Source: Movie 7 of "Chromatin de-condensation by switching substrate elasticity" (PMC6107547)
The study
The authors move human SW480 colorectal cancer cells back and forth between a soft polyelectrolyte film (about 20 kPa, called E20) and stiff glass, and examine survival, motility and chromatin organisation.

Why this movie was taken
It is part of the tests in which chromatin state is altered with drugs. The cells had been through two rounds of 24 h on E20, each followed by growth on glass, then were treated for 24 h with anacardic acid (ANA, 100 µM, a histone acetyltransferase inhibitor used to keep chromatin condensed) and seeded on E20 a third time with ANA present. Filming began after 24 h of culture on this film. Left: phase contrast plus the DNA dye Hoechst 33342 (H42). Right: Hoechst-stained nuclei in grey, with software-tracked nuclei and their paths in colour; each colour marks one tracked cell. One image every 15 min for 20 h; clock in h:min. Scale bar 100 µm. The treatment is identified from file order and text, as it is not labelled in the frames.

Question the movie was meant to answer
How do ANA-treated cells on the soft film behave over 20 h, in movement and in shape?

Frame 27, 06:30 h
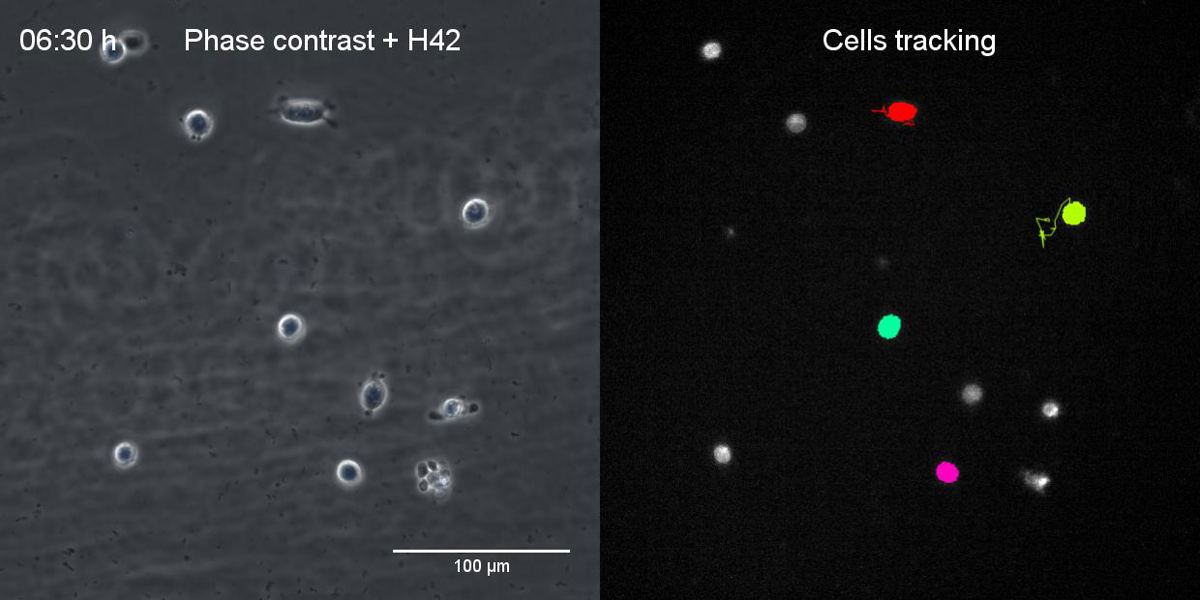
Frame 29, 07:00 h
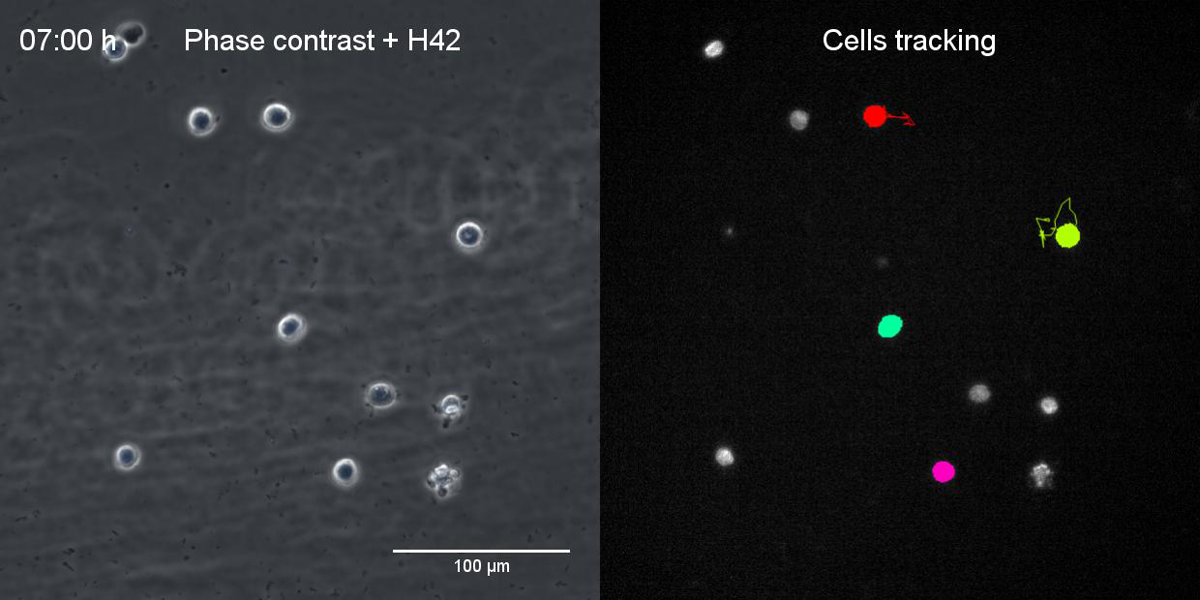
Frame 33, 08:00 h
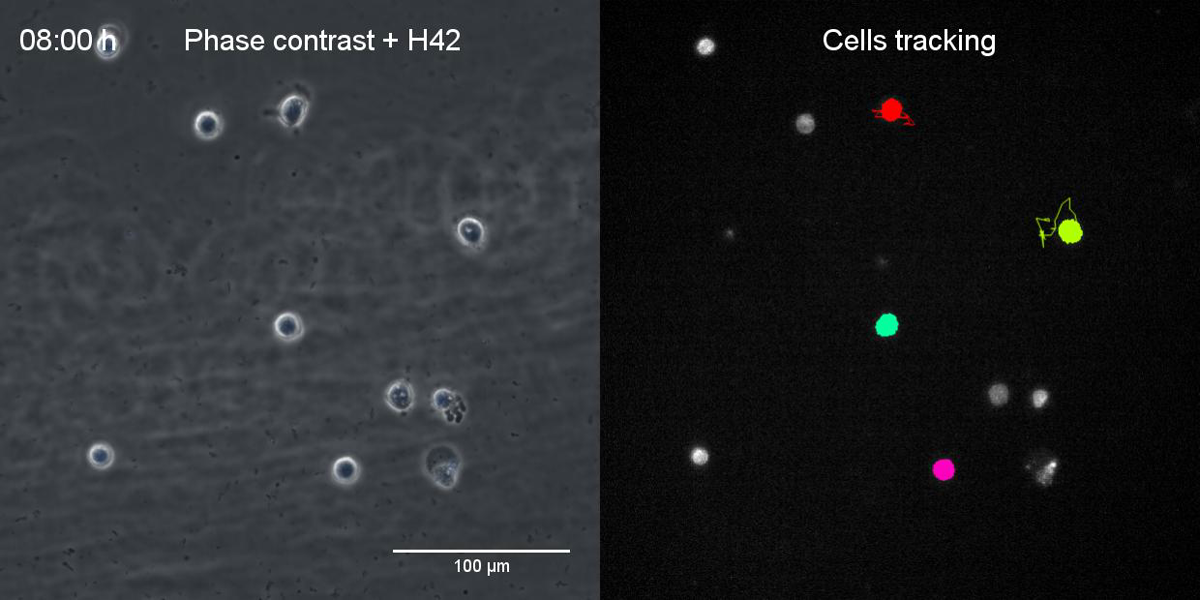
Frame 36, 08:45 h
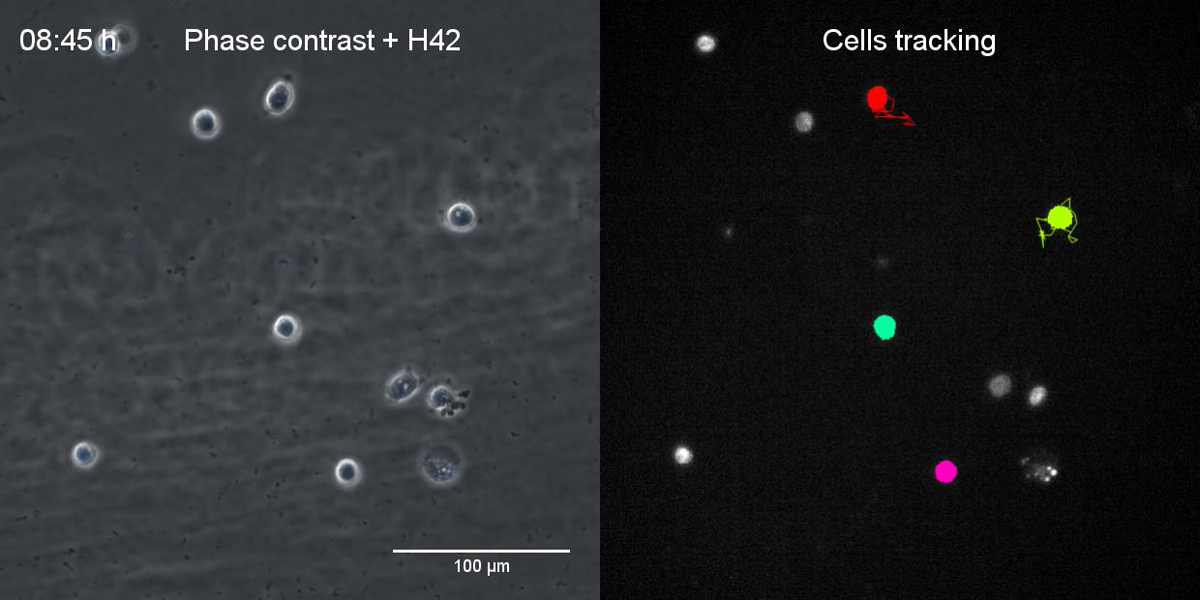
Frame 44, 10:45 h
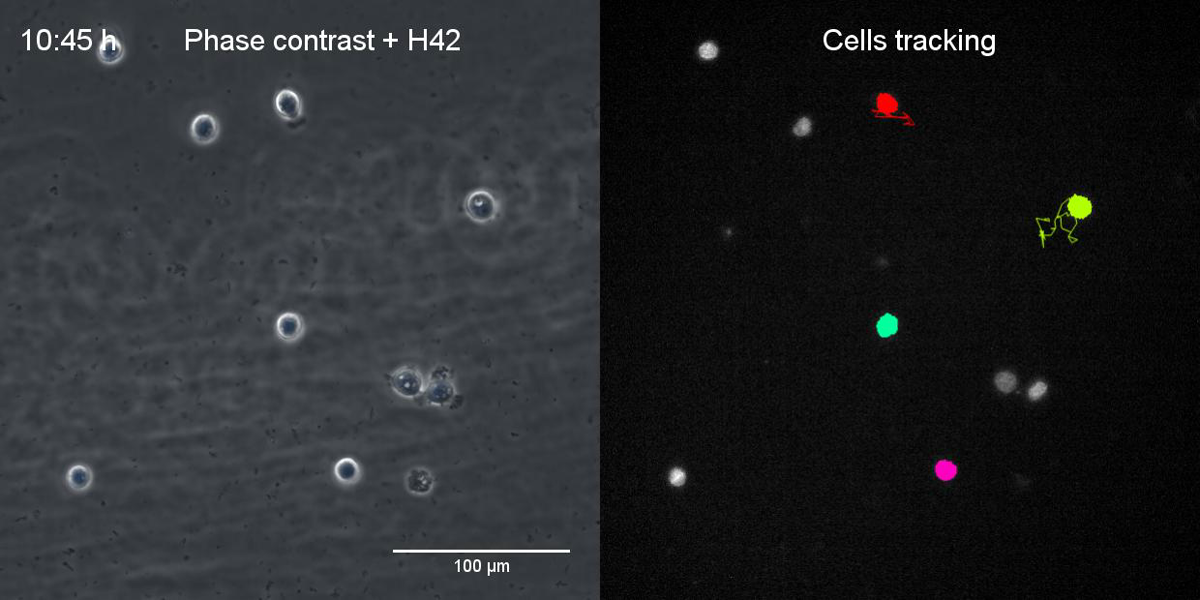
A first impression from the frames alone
A cell that looks early-apoptotic appears to recover after joining a neighbour. Seen: the nucleus becomes compact and bright and the surface granular from about 06:30–07:00. It stays whole for hours, and after pairing at 11:15–12:30 it gradually dims toward its partner's level by 15:00. Cells with granular blebs elsewhere in the field usually broke their nuclei within about 15–30 min. Known: some cells recover from early apoptotic changes (anastasis). Inference: this may be recovery helped by contact, or recovery from transit stress. Stacking and flattening of nuclei also change Hoechst brightness, so chromatin state is unproven.

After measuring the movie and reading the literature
A rounded cell spreads; no rescue from death
One cancer cell whose small bright nucleus looked like early cell death was more likely a living, poorly attached cell: its total DNA signal stayed steady, four cells that really died looked different, and its nucleus dimmed as it spread beside a neighbour.

No apoptosis marker or 3D volume exists for this movie, so the decisive tests cannot be run. What follows concerns one cell.

The first reader saw a compact, bright, granular cell that joined a neighbour and dimmed, and suggested recovery from early apoptosis. The sequence is real. The cell pulls its nucleus through a narrow neck into a second lobe of its own body, frames 21-25. Its nucleus is then about 17% smaller than before for several frames, below every 4-frame average before the transit. That part of the observation stands, although single earlier frames reach the same values (3 of 20 by area).

The reading as apoptosis is weaker. Total Hoechst signal stays within 5.7% over frames 1-42 while brightness and area oppose each other, as when a nucleus rounds or flattens; compaction of chromatin cannot be separated from flattening in 2D. Brightness is near baseline at frames 31-35, hours before contact. At frames 42-45 the nucleus widens and dims quickly as protrusions touch the neighbour and the cell flattens. Contact and spreading fall within one or two 15-min frames, so their order is unknown. The nucleus brightens again at frames 76-77, so the dimming is not a lasting return to health. The neighbour's own nucleus dimmed by half as it widened while alone, partly through falling total signal, so contact is not needed for dimming.

Four of the ten nuclei in the field died. All four broke up, lost shape or collapsed within about 1-4 frames; this nucleus stayed whole to the end. One caution: the top-edge dying nucleus kept a compact bright mass for hours, so long-lasting compactness alone does not prove life. The four colour-masked cells were too noisy to help.

Similar dark protrusions on living cells are seen in Movie 6, without ANA (not counted). The source paper describes round-to-spread switching for untreated and TSA cells, smaller nuclei in rounded cells, and short contacts and 43% survival under ANA. Fig 6A shows the touching nuclei without comment. Reversal of apoptosis is known with triggers, washout and reporters, and living colon cancer cells bleb.

I judge ordinary shape change about 82% likely, mild transit stress 11%, and true reversal of apoptosis 4%. Whether the pair fused or only lie close is unresolved. A caspase reporter with confocal nuclear volume would decide.

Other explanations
1. Transient, non-apoptotic stress or compression from the nuclear transit. For: sustained compaction begins with transit, about 17%. Against: same values in single frames before it; brightness near baseline by frames 31-35. About 11%. It overlaps with the main reading.
2. Anastasis, with or without help from contact. For: compact nucleus, knobs, later spreading; a top-edge dying nucleus shows that compactness can last. Against: nucleus never breaks (4 of 4 dying ones did), total steady, brightness normal before contact, dimming reverses at frames 76-77. About 4%.
3. Partner engulfed a dead R. Against: nucleus whole, total about 41-47k at frames 76-81. About 1%.
4. Focus, bleaching, display. Background 6-13 grey levels, R total not falling. About 2%.
Separate and unresolved: fusion, cell-in-cell or close contact of the pair from frames 46-50 on.

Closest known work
Nearest: PMC6107547 (source, opened): same cells and film; round-to-spread switching and smaller nuclei in rounded cells. Left as new: one cell's nuclear transit, mild compaction and later spreading beside a neighbour under ANA, cause untested.
PMC6170572 (anastasis review, opened): blebbing, shrinkage and nuclear condensation reverse in HeLa, Hoechst time-lapse; differs by a defined trigger, washout and reporters. Here ANA stays on and nothing reports apoptosis.
PMC5363831 (opened): round LS174T colon cancer cells bleb while alive; apoptosis excluded (data not shown there); other line and substrate.
PMC5906457 (opened): poorly adherent A375 cells bleb continuously.
PMC3805547 (opened): same group, SW480 on soft films; mitotic death, no reversal in passages read.
Abstracts only: PMC5310529, PMC5655817, PMC12527910.

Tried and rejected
Blue-overlay measurement of 4 colour-masked cells: r=0.89 against grey panel, but totals drift 19-41% and area-brightness r is only -0.06 to -0.49; it does not support the reading and is too noisy to refute it. Two-nucleus fit dropped where nuclei overlap. Ordering contact against spreading by phase halo was inconclusive at 15 min. My earlier statements that compaction was absent, and that three cells died, were corrected: compaction is mild but sustained, and four died.

